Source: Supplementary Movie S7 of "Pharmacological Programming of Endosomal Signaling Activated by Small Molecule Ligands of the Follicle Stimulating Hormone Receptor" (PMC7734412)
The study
The authors compare the hormone FSH with small synthetic ligands of its receptor, FSHR, in HEK 293 cells, and test how each affects receptor trafficking, recycling and cAMP signalling.

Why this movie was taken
It belongs to a set testing whether the endosomal adaptor protein APPL1 matters for recycling under each ligand. Going by file order, the cells were given APPL1 siRNA and then B3 (a benzamide ligand, 10 µM, 5-20 min); the file has no caption, so ligand and siRNA are inferred. One greyscale panel, live TIRF microscopy (only the part of the cell next to the coverslip is lit). The signal is FSHR tagged outside the cell with SEP, a pH-sensitive GFP that is bright at neutral pH, as at the cell surface, and dim in acidic vesicles. Recorded at 10 frames per second for 1 min, at 37°C; printed clock 00:00:00 to 00:00:59. No scale bar.

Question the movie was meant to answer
In cells depleted of APPL1, do receptor insertion events occur at the surface under this ligand, and how often?

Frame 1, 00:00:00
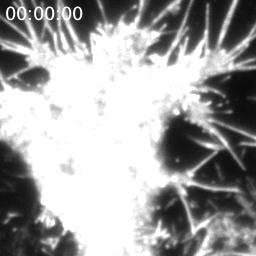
This HEK 293 cell is holding a large pool of FSHR in the plasma membrane pressed against the coverslip. SEP sits on the receptor's extracellular part, so it shines at the neutral pH outside the cell and dims inside acidic endosomes. In other work, activated FSHR raises cAMP through Gs, enters small, very early endosomes and is largely recycled. The adaptor APPL1 marks a subset of these endosomes and supports that return, under control of cAMP and PKA. When a recycling vesicle fuses, its SEP meets neutral medium and should flash as a brief punctum that spreads into the membrane. The test is whether such insertions persist, and how often, when APPL1 is depleted and B3 is the ligand, both inferred here.

At the start, receptor fills the adherent footprint and coats the thin processes radiating from it, filopodia or retraction fibres, showing that it spreads through continuous surface membrane. Small dim patches within the footprint are probably membrane lifted from the glass. A fainter, patchy neighbour may express less receptor or adhere less closely. The main footprint is saturated, so insertions there could be hidden; the margins and processes are more readable. A single frame cannot tell a fusion event from a stable receptor cluster, so recycling cannot yet be judged.

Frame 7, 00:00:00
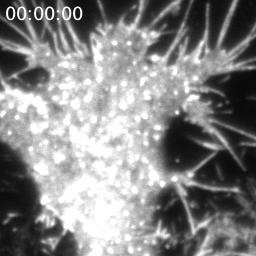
FSHR in this cell is now resolved into a plasma membrane sheet studded with dense puncta, but nothing here shows receptor leaving or entering the surface. The footprint loses its glare within 0.6 s, too fast for bulk endocytosis. The loss is not confined to the thick cell body: the thin upper processes, which hold only surface membrane, also lose about a quarter of their signal, the upper lobe about a third, and the fainter neighbour about a sixth. SEP bleaching at the surface is therefore the likeliest main cause, probably fastest where the illumination is strongest. Fading of deeper receptor, such as newly made receptor in the neutral ER, may add to it under the cell body, where the signal is still clipped.

The puncta emerge as this haze falls and hold their positions, including the pair in the upper lobe and the spot at the margin of the gap, so they were there already. They are probably receptor clustered in clathrin-coated pits, or in vesicles not yet acidified. They cannot be counted as insertions. The lower centre is still too bright to read.

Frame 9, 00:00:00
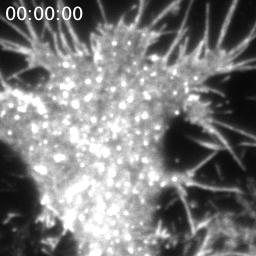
The cell still shows no receptor insertion: its FSHR clusters hold their places while the signal around them keeps fading. The fall is steady, no receptor streams away from the clusters, and the processes lose roughly a tenth in this 0.2 s, much as the upper lobe does. That fits surface bleaching better than bulk endocytosis, with fading deeper light perhaps adding to it under the cell body.

The lower centre, unreadable before, now resolves into separate puncta, probably unmasked rather than newly delivered. The pair in the upper lobe persists, as expected for receptor held in coated pits or docked vesicles, which in other cells last for seconds to minutes; a fusion flash would spread and fade sooner. A few weaker spots, such as one at the base of the upper-left processes, fade almost into the surrounding membrane. They may have bleached, moved off the glass or acidified; without a spreading halo, they are not evidence of fusion.

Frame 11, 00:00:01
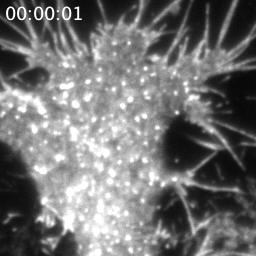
The cell's surface FSHR clusters mostly stay in place, and no clear insertion occurs over this short interval. Diffuse signal keeps falling at nearly the same pace in the cell body, upper lobe and upper processes, and more slowly in the neighbour and the lower processes. That gradient follows position in the field rather than cell thickness, so it fits bleaching under uneven illumination better than loss of deep receptor, and it leaves the clusters easier to separate.

Individual clusters flicker. In the upper-lobe pair, the left punctum loses about a sixth of its signal while its partner holds, and a spot near the lower edge of the left lobe also weakens. Bleaching alone should dim close neighbours similarly, so a vesicle or pit shifting slightly in depth may contribute, but a change this small and brief may equally be noise. Without a flash or spreading halo, neither fusion nor scission can be called. A second or so is too short to judge how often recycling occurs without APPL1.

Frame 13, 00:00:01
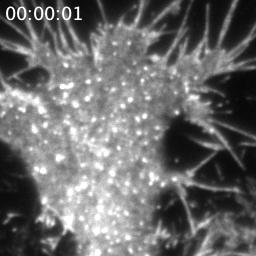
The cell keeps nearly all its FSHR clusters in place over this fraction of a second, but one patch of membrane is the first to look even slightly like a possible insertion. In the left-centre of the footprint, just above the elongated central clusters, a faint grainy brightening appears and then becomes a smoother, broader disc while its surroundings dim. That could be receptor spreading from a vesicle that has just fused. However, no bright punctum precedes it, so a deeper vesicle nearing the membrane, or uneven haze unmasked by the fading, fits equally well. It should be followed but not counted.

The elongated central clusters lose light and shrink, while a merged cluster near the left margin separates into two puncta. Both probably reflect less overlying glow and saturation rather than receptor moving.

The left upper-lobe punctum dims no further beside its partner, so its earlier dip was probably flicker.

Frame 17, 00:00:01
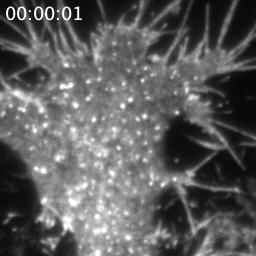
The cell now gives its first strong candidates for FSHR insertion. In the lower left of the footprint, just below the diagonal row of clusters, a bright patch appears within about a tenth of a second, already about twice as wide as the stable puncta, while nearly all the surrounding membrane keeps dimming. In the same instant a smaller, sharp flash appears inland of the folded left margin. Bleaching or fading haze cannot brighten a spot, so SEP there has either met neutral medium as vesicles fused or arrived in still-neutral vesicles entering the TIRF field. The abrupt onsets favour fusion, but only outward spread and decay would confirm it. If they hold, some insertion persists despite the inferred APPL1 depletion.

The faint disc above the central clusters has melted into the membrane within a few tenths of a second. That suits receptor diffusing away after fusion, but also a deeper vesicle retreating, so it remains uncounted. The central clusters thin to a weak streak, probably because overlying glow is fading, while most other puncta stay put.

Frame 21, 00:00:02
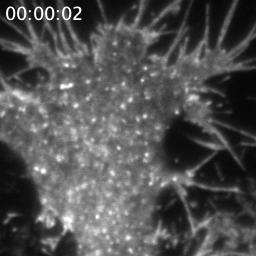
The cell's two candidates now behave as FSHR insertions should. The patch below the diagonal cluster row holds its core for about 0.1 s, then breaks into a broader, uneven glow and sinks almost into the membrane by about 0.4 s. The smaller flash near the left margin more than doubles in width within 0.2 s as its centre fades. Neighbouring clusters dim but remain distinct, so general fading cannot explain these losses. The likeliest sequence is that recycling vesicles fused, exposing SEP to neutral medium, and their receptors then diffused away through the membrane.

Beside the gap the cell shows something different. A punctum already present at the footprint edge brightens while sliding along the margin by a little more than its own width, toward an existing cluster, and stays compact. Receptor that has entered the membrane should spread rather than travel as a sharp spot, so this is probably a still-neutral vesicle approaching the membrane.

Two probable insertions suggest recycling is not abolished if APPL1 is indeed depleted, but give no usable rate.

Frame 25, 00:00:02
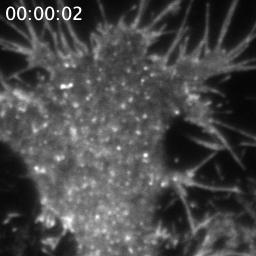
The cell brings one FSHR vesicle to rest beside the gap and gives two brief, weaker signs of insertion. The moving punctum slides a little further, stops within about 0.2 s and reaches a plateau while most clusters dim, never widening. That is probably a still-neutral vesicle docking. Fusion that holds its cargo is less likely, since such persistent events were reported in mature neurons and not in heterologous cells (PMC4217495).

Just below a hazy patch in the left-centre, a sharp punctum shines for about 0.1 s, then disappears as the patch strengthens toward that spot. Nearer the lower edge, another flash loses most of its centre equally fast over a faint, broader glow. Receptor may have spread into the membrane at both, but these remnants barely rise above the fading haze, so I would not count them.

The upper-lobe puncta lose much of their signal together while many elsewhere persist. Shared bleaching, strongest in this part of the field, or slight lifting from the glass explains this more simply than simultaneous endocytosis.

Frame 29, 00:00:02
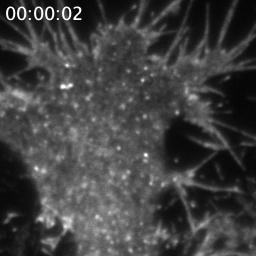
The cell gains one possible new FSHR delivery while an earlier candidate dissolves. To the right of the diagonal cluster row, a small punctum switches on in the last tenth of a second beside a weaker existing spot. Most of the membrane is still dimming, so this gain is not bleaching or haze. It could be a vesicle that has just fused, or a still-neutral one entering the TIRF field; it has had no time to spread.

The elongated left-centre patch holds for about 0.3 s, then sinks quickly into a faint, broader glow. Receptor diffusing into the membrane after fusion would do this, but the diagonal row also weakens and no clear halo moves outward, so I still would not count it.

The punctum beside the gap stays bright, compact and stationary, as a docked vesicle would. The count remains two probable insertions.

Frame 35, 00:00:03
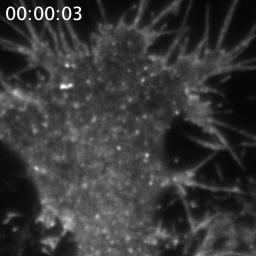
The cell adds no secure FSHR insertion here, and its newest candidate fades almost at once. The punctum right of the diagonal cluster row loses over half of its centre within about 0.1 s and leaves a weak glow nearly twice as wide for a few tenths of a second. Receptor released by fusion would do this, but the glow is close to the membrane's own graininess, so it stays a weaker candidate rather than a count.

The punctum beside the gap holds for about 0.2 s, then dims clearly while staying compact, as its weaker companion persists. That is not the broadening expected of full collapse. It was probably a docked vesicle moving slightly away from the membrane, with bleaching contributing.

The isolated central punctum barely changes, as expected of a stable receptor cluster, probably in a coated pit. Diffuse signal keeps falling, and the count remains two probable insertions.

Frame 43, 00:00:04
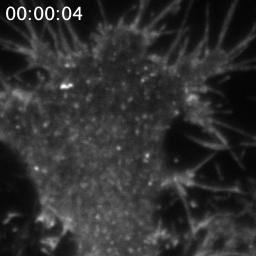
The cell makes no clear FSHR insertion over this interval; its surface receptor mostly stays put or fades in place. In the lower left-centre, a soft punctum strengthens slightly within about 0.1 s, then sinks over the next half second or more until it barely stands above the membrane. It was already present and shows no spreading halo, so a vesicle retreating from the membrane, or a cluster loosening as it bleaches, explains it at least as well as fusion.

The isolated central punctum and the brighter left-margin punctum lose much less, so bleaching alone probably does not account for that fade. The punctum beside the gap stays compact and no longer clearly dims, which favours a docked vesicle or stable cluster.

At the base of the right-hand processes, a patch becomes rounder and brighter. Ruffling membrane pressing onto the glass probably explains this better than receptor delivery. The count remains two probable insertions.

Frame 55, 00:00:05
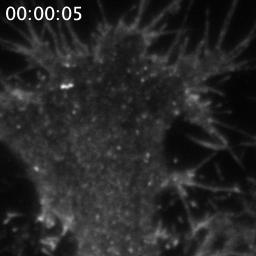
The cell completes no clear FSHR insertion over this second. A soft patch inland of the left margin strengthens into a short bar within about 0.1 s, then sinks into the membrane over the next few tenths. It was faintly present beforehand and throws no halo outward, so a vesicle nearing and leaving the membrane, or flicker, fits as well as fusion. Close to the lower edge of the footprint, a flash near 5.3 s widens as it fades within 0.1 s, but it lies between existing puncta and remains a weak candidate.

Existing clusters lose signal unevenly. The isolated central punctum and the one beside the gap both dim by more than a third without widening, the latter in step with its weaker companion, while the left-margin punctum stays prominent. Bleaching contributes, but the difference suggests some clusters are also losing receptor or moving slightly deeper.

At the lower-left edge, folded membrane keeps reshaping, probably through actin-driven ruffling rather than receptor delivery. The count remains two probable insertions, too brief a sample for a rate.

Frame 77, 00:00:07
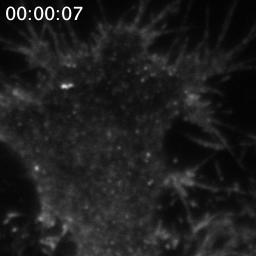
The cell still completes no clear FSHR insertion over these two seconds, and its surface receptor mostly holds position as the signal keeps draining. The left-margin punctum stays bright and stationary while the membrane around it dims, as expected of receptor trapped in a long-lived coated pit or still-neutral docked vesicle. The short bright bar in the upper left also persists, whereas weaker puncta, including one at the upper rim of the gap, fade nearly into the background without widening. Bleaching probably contributes, but the unequal loss suggests some clusters also disperse or move off the glass.

Near the centre, a small punctum flashes at 7.5 s and has already lost half its signal 0.1 s later without clearly widening, so a brief vesicle visit fits at least as well as fusion. A faint spot at the base of the upper-right processes also looks stronger at the end.

The lower-left folds soften and thin, consistent with ruffling. The count stays at two probable insertions, although small ones could be missed.

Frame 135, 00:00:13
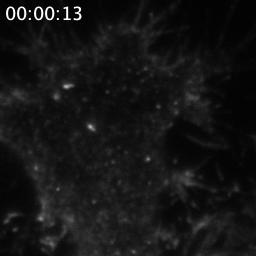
The cell becomes busier here: several FSHR sites appear while bleaching drains the rest of the membrane. The clearest delivery comes at 13.3 s, just below the upper-left bar. A faint punctum has rested there for about a second; it brightens several-fold within 0.1 s and is already wider and dimmer 0.1 s later. A docked, partly acidic vesicle whose pore opens to neutral medium, releasing receptor into the membrane, explains this best, so it is a third probable insertion.

The brightest arrival behaves differently. An elongated spot in the left-centre builds steadily from about 10.5 s to 11.4 s, then dims in place without widening. Fusion should light SEP almost at once, so a still-neutral vesicle or short tubule moving into the TIRF field is likelier; the shape could also be two adjacent vesicles. A sharp punctum in the lower left similarly builds over most of a second from about 9.7 s and fades slowly, still compact. A central punctum brightens near 8 s and is gone by 10 s, again without spread.

If APPL1 is depleted, delivery probably continues under this ligand, but most new spots are vesicles near the membrane rather than proven insertions.

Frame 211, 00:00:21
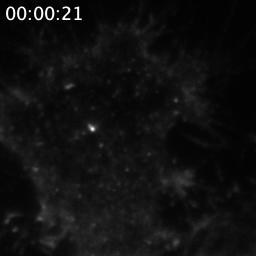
The cell makes its clearest insertions so far. The flash below the upper-left bar finishes dispersing within a few tenths of a second. At 15.9 s a punctum in the lower left, sitting on a faint earlier spot, flashes and widens into a dim ring-like glow within 0.2 s. At 16.0 s, just inland of the bright left-centre structure, a spot absent 0.1 s before outshines nearly everything, then roughly doubles in width over 0.2 s and spreads further while its centre drains away, the glow lingering for most of a second. Its summed signal does not fall at first, so the receptor is spreading, not leaving the TIRF field. That fits SEP meeting neutral medium and FSHR diffusing into the membrane, and makes five probable insertions.

The left-centre structure does the opposite. It regains brightness from about 14 s, rounds up, turns, and never spreads, so it is probably a still-neutral vesicle or short tubule held in the TIRF field.

The punctum beside the gap dims gradually between about 16 and 18 s without widening, perhaps by moving deeper. A punctum at the gap's upper rim strengthens near 17 s and stays.

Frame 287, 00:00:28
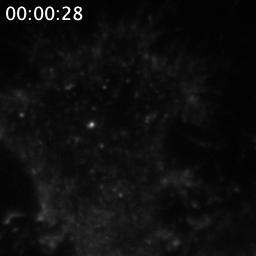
The cell inserts FSHR repeatedly here. Five flashes each appear within 0.1 s and widen as they fade over a few tenths of a second: at 21.4 s just inland of the left-centre structure, close to the 16 s site; at 22.3 and 23.7 s in the lower footprint; at 23.0 s toward its lower right margin; and at 26.7 s in the lower centre, the brightest. At the first, a faint punctum was already waiting, as a docked, acidic vesicle would. Receptor released by fusion explains all five, bringing the count to ten probable insertions.

Other arrivals do not spread. An upper-central punctum switches on at 22.2 s and stays compact for over six seconds, probably a docked, still-neutral vesicle. Another, inland of the left margin, appears by 27 s and persists. Beside the gap, a spot wanders upward along the margin between about 24 and 28 s, changing brightness and shape as it goes; a moving vesicle or tubule fits this better than fusion.

The left-centre structure swings its axis through some 70 degrees over these seconds, as a pivoting vesicle or tubule would. The punctum on the gap's upper rim fades away by about 25 s.

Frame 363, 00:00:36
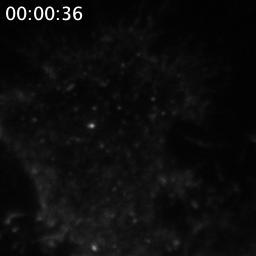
The cell keeps inserting FSHR while vesicles hover close by. Three flashes rise within 0.1 to 0.2 s and widen as they fade: near the lower edge at 29.3 s, in the lower left-centre at 30.8 s, and between the left margin and the left-centre structure at 34.4 s. The last two keep roughly constant summed signal as they spread, as receptor diffusing from a fused vesicle should. They bring the count to thirteen probable insertions.

The brightest flash is not one of them. Between the left-centre structure and the gap, a punctum builds over about 0.2 s to rival that structure at 32 s, then jitters by about its own width, dims, recovers and leaves only by about 33.6 s. It never widens, so it is probably a still-neutral vesicle tethered near the membrane, at a site where others come and go from 30 s. A flickering spot near 29 s in the patch below the gap is also unspread.

Near the lower edge, a punctum appears by 34 s and stays bright at 36 s, as a docked, still-neutral vesicle would. A short rod in the lower centre turns between 32 and 34 s and is gone by 36 s, probably a passing tubular carrier.

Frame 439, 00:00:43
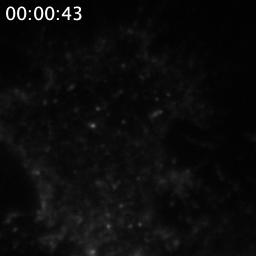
The cell mainly moves FSHR vesicles along its adherent surface here and completes no clear insertion. In the lower centre, a punctum leaves a steadier companion at about 40 s and glides across the footprint in a nearly straight line, some eight times its own width in two seconds, then stops. Near 41.8 s a second punctum sets out from the same place along a different path, passing at its brightest at 42.3 s and slowing by about 43.5 s. Both stay compact throughout. Receptor released into the membrane would spread instead, so these are probably still-neutral vesicles carried by motors, most likely along microtubules.

One weak candidate breaks the pattern: at 43.0 s, inland of the gap, a faint standing punctum brightens abruptly and smears outward within 0.1 s, too dimly to count.

At the gap's upper-left rim, one site is active twice: a punctum at 37 s becomes a streak by 38 s and fades, then flares at 42 s and is a dimmer rod at 43 s. This is probably a tubular carrier repeatedly entering the TIRF field. The lower-edge punctum lasts until 43 s while shifting outward and blurring, which favours a moving vesicle or shifting membrane. The count remains thirteen.

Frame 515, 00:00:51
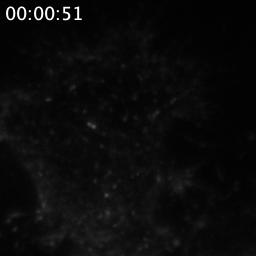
The cell shows another bright vesicle visit and only weak signs of insertion. Just inland of the rod on the gap's upper-left rim, a punctum builds over about 0.4 s to outshine everything else at 47.6 s, wobbles and flickers beside the rod for about a second, then vanishes within 0.1 s near 48.7 s. It never widens, so it is more likely a still-neutral vesicle tethered near the membrane, perhaps budded from the rod, than receptor spreading after fusion. Its sudden end could be release or departure. A spot in the lower part of the footprint near 45.5 s brightens over 0.1 to 0.2 s, broadens and fades, a weak insertion candidate that I leave uncounted.

In the lower centre, a weak spot brightens at 45 s, dips at 46 s, rises again at 47 s and is lost by 50 s, always compact. It sits where the vesicle that moved at 42 s came to rest, so it is probably that vesicle bobbing within the TIRF field. Nearby, another spot builds slowly from 48 to 51 s, more like an approaching vesicle than sudden fusion.

The left-centre structure now resolves into two lobes, favouring paired vesicles or a tubule. The count stays at thirteen probable insertions.

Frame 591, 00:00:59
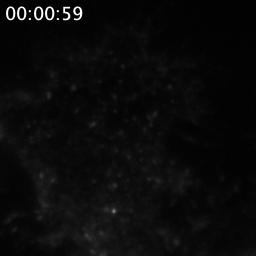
The cell resumes clear FSHR insertion. Two sites lie beside the left-centre structure: one at 53.6 s, and one at 55.5 s that swells within 0.3 s into a soft disc, still visible half a second later. A third, at 54.4 s near the lower left edge, also widens as it fades. All three light up within 0.1 s where little or nothing showed before, and their summed signal does not fall as they spread, so receptor is diffusing through the membrane after fusion, not retreating in a vesicle. The count reaches sixteen probable insertions.

In the lower centre, a sharp punctum absent at 57 s switches on within about 0.2 s at 58.7 s and is the brightest object at 59 s. It has not widened in 0.3 s, so a docking, still-neutral vesicle fits better than full collapse.

To the right of centre, one punctum appears by 53 s, stays compact until 57 s and is nearly gone by 59 s. A neighbour below it brightens until about 56 s, then fades. Both suit docked, still-neutral vesicles. The slowly built lower-centre spot also lasts until about 57 s before disappearing, while the left-centre structure shrinks and dims.

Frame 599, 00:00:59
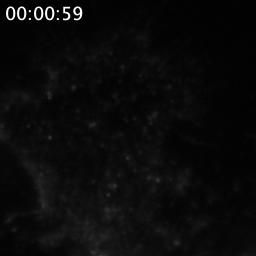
The cell delivers FSHR once more, at the upper-left margin. A sharp punctum flashes at 59.1 s beside a faint existing smudge, and within 0.2 s it is about twice as wide and a third as bright at its centre, thinning into the membrane over the next half second. Its summed signal stays nearly constant as it spreads, so receptor diffusing away after SEP meets neutral medium explains this better than a vesicle retreating, though membrane movement may contribute to the smear. It is the seventeenth probable insertion.

The lower-centre punctum stays compact for another half second, then vanishes within 0.2 s over weak, patchy membrane, with no glow spreading from it. A still-neutral vesicle leaving is likelier than release, so it stays uncounted. Inland of the left margin, another punctum builds gradually over about half a second and persists, probably a docking vesicle.

If APPL1 is depleted, insertion continues under B3, but one cell without identified controls cannot show whether its rate changed.

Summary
This HEK 293 cell holds SEP-tagged FSHR in its adherent membrane and thin processes, and exchanges some with internal vesicles. In other work, activated FSHR enters very early endosomes and largely recycles; fusion exposes SEP to neutral medium as a flash. At 0 s glare hides the footprint; by 1 s dense, pre-existing puncta emerge, probably coated pits or still-neutral vesicles. Footprint, processes and neighbour all fade over seconds, mainly through bleaching, not bulk endocytosis. Against this loss, two kinds of bright spot appear. Insertions light up within 0.1 to 0.2 s, then widen about twofold within a few tenths of a second as receptor diffuses away: two at 1.6 s, eleven between 13 and 35 s, three at 53.6–55.5 s and one at 59.1 s. Vesicles stay sharp, jitter, glide or dock for a second or more, including the brightest flashes at 32 and 47 s and two that travel across the lower footprint at 40–43 s. A left-centre structure builds at 10.5–11.4 s and remains, dimmer, at 59 s.

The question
Yes, for this cell: if APPL1 is depleted and B3 is present, both inferred, FSHR insertion continues. I count about seventeen probable events in the minute, each with abrupt onset and spread, plus about eight weaker ones. This is a minimum: early glare hides events and small ones are lost. There is no scale bar, so no rate per area. In other work APPL1 depletion strongly inhibited recycling of the related LHR, and blocked FSHR recycling too (PMC5732320). Persistence here could mean that B3 lets receptor bypass APPL1, that knockdown was partial, that the arriving receptor is newly made, or that the inferred condition is wrong. By the same strict automated criteria, which catch sixteen flashes here, four companion cells of uncaptioned treatment show none, none, fourteen and about sixty, so cells or conditions differ widely. Without identified controls and proof of knockdown, the movie cannot show whether APPL1 matters under B3.

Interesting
1. Before several insertions (13.3, 15.9 and 21.4 s) a faint punctum waits at the site, then brightens abruptly. These may be docked vesicles, dim because still acidic, that fuse where they rest; confidence is moderate. A pH-insensitive second tag on the receptor would show docking and fusion separately.

2. The brightest spots are not the insertions. They stay sharp for a second or more, so they are probably still-neutral vesicles; cargo-retaining fusion was reported in mature neurons but not in heterologous cells (PMC4217495). A brief acidic wash would dim SEP open to the medium but spare a sealed vesicle.

3. Four insertions (16.0, 21.4, 53.6 and 55.5 s) fall close to the left-centre structure, which lasts some 48 s, pivots and resolves into two lobes. It could be a neutral tubule or paired vesicles feeding nearby fusion sites, or the closeness may be chance; confidence is low. Event maps compared with random placement, plus endosome and exocyst markers, would test this.

